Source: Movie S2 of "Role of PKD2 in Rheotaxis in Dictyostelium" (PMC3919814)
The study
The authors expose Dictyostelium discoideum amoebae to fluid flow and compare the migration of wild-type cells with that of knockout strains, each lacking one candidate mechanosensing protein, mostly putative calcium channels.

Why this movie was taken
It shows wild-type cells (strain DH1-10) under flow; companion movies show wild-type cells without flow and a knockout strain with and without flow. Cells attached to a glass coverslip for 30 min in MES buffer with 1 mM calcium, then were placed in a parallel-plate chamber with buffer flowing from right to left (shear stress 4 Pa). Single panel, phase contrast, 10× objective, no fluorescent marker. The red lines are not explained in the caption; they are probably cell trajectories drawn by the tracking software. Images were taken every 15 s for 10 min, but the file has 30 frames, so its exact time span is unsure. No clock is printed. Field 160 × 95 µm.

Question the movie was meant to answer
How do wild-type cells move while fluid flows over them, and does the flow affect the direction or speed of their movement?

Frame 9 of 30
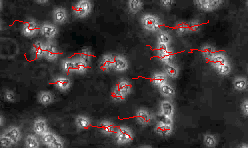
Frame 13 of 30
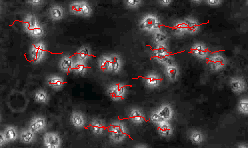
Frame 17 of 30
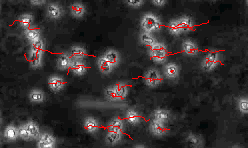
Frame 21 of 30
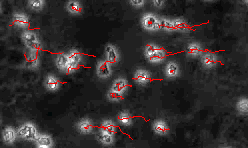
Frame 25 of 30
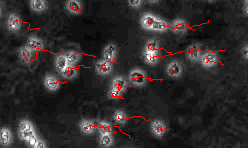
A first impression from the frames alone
One amoeba advances in three discrete steps, each with a compact, phase-bright phase. Seen: the cell holds still to about frame 8, steps about 6 µm downstream (frames 8-11), stays nearly still (11-18) and becomes broad and phase-dark. It then brightens and moves about 10 µm (19-23), pauses and darkens again (24-26), and brightens and moves about 6 µm (27-30). Steps start about 8-10 frames apart, or 2-2.5 min if frames are 15 s apart. Established: crawling Dictyostelium can alternate spreading and myosin II contraction. Inference: under shear, net downstream gain may occur mainly in the contraction and release phase, when contact is smallest, so flow could ratchet an internal cycle rather than steer protrusion. The notes describe two of these contractions but not the repeated stepping. Three steps in one cell do not prove periodicity.

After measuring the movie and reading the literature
One amoeba moves downstream in three bursts
One amoeba under flowing liquid moved downstream in three bursts separated by pauses, but it was also bright while standing still, and 14 neighbouring cells showed no clear sign that being compact lets the current push them along.

Missing tests first: contact area, myosin dependence and higher frame rate cannot be tested in these movies. The population test that could be run did not support the ratchet.

What is seen is one cell. It stays near its start until about frame 8, moves 6 µm downstream by frame 11, makes no net advance to frame 19, covers 8.5-10 µm by frame 23, pauses to 27, then moves 4-5 µm into contact with the slow pair (pictures). With neighbours masked, the middle burst and its flanking pauses are recovered. The field does not jump with it, so drift or missing frames do not explain the bursts.

The link to brightness is half right. Three of three bursts are bright, and both dark, flat-looking phases (16-18, 25-26) are still. But the cell is brightest at frame 13, and the four intervals ending at 12-15 are bright and still. The first and last bursts happen beside other cells, whose halos overlap it. Two intervals (11 and 8 frames) do not make a rhythm (p 0.095).

A ratchet predicts more downstream gain when cells are compact. In 14 other wild-type cells under flow, brightness and downstream step are unrelated (median rho 0.04, 8 of 14 positive), and an injected coupling of 0.2 µm per frame per SD would have been found with 97% power. A smaller coupling, or one confined to some cells, could be missed.

Not everything points that way. Using halo area, cells under flow tend to be faster when compact (11 of 14), the opposite of wild-type cells without flow (3 of 14; p 0.014, uncorrected). The downstream component alone is not significant, and the difference fades in better-isolated cells (p 0.13, then 0.42 and 1.0), so crowding or lost sample size could explain either result. A weak downstream gain in compact knockout cells under flow (10 of 16) behaves the same way. I therefore keep the ratchet at 0.12, not zero.

The best reading, inferred, is stop-and-go crawling with changing cell height, on the downstream bias plotted in Fig 1 of the source paper, which reports unchanged speed and greater persistence and, in what I read, nothing on steps or brightness. Spreading and contraction cycles with pauses are known in Dictyostelium without flow (PMC8666840). What remains new is a description of one cell; the mechanism is not supported.

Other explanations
1. Flow ratchets a contraction cycle: about 0.12. For: two dark-still to bright-moving transitions (17-20, 25-28); the compact-is-faster trend under flow; pkd2 KO under flow gains 0.10 µm/frame more downstream when compact (10 of 16, CI 0.01 to 0.19). Against: bright and still in 12-15; no brightness coupling in 14 cells; area v. downstream step not significant (p 0.36) and not different from no-flow (p 0.68); in the isolated subset compact minus spread downstream is 0.02 (3 of 7).
2. Intrinsic oscillatory spreading/contraction independent of flow: about 0.10. For: PMC8666840. Against: two intervals, periodicity p 0.095, no marker.
3. Neighbour effects (leaving upstream cells at step 1, joining the slow pair at step 3; shielding; overlapping halos): about 0.07 as main cause. For: contacts visible in checks. Against: step 2, the largest, is in the open.
4. Dropped frames, drift or focus: under 0.03.

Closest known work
Nearest: PMC8666840 (opened): oscillatory Dictyostelium cells spread and contract, myosin signal rises as area shrinks, no net motion during the spread/contract episode shown; amoeboid cells' phases are called not well separated or periodic. Same: spreading/compaction cycle with pauses; differs: no shear flow, no link to downstream gain. What is left as new is only the description of one cell under flow.
PMC3916393 (opened): large fluctuations of speed and relative contact area, no flow-ratchet test in the passages read.
PMC2864235 (opened): alternating stochastic protrusion and retraction, no flow.
PMC11592243 (opened): DH1-10 under shear; cells stop, round up with less contact, then detach; upstream cells shield downstream ones.
PMC8415421 (passages opened): shear-induced migration, myosin II relocalises after stimulation; no stepping in the passages read.
PMC3919814 (source, opened).
PMC4172474 (not opened; abstract): shear adhesion assay.

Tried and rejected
Mean-shift tracking was pulled onto neighbours' halos; replaced. First segmentation followed the cell only in frames 19-27. 
Withdrawn: my earlier argument that bursts are commoner without flow (8 of 13 v. 1 of 15). It used signed x-steps, so ordinary turning in no-flow cells counts as clustering. With speed instead: main 3 of 15, no-flow wild type 1 of 13, no-flow KO 1 of 11, KO under flow 3 of 14: no clear difference. 
Counter-results kept: in no-flow movies brightness v. speed is negative (wild type -0.38, p 0.03; KO -0.14, p 0.009); no-flow KO compact minus spread along x is -0.26 (2 of 12, CI -0.41 to -0.11) although no flow defines that axis, so nominally significant x-effects arise without flow. Bright minus dark using end-of-interval brightness is 0.0 (7 of 14). Brightness and area are related in the three other movies (medians -0.33, -0.40, -0.36) but not in the main movie (-0.04), so these are not interchangeable measures of compactness here. One run stopped with an error after its first setting; repeated in a check.

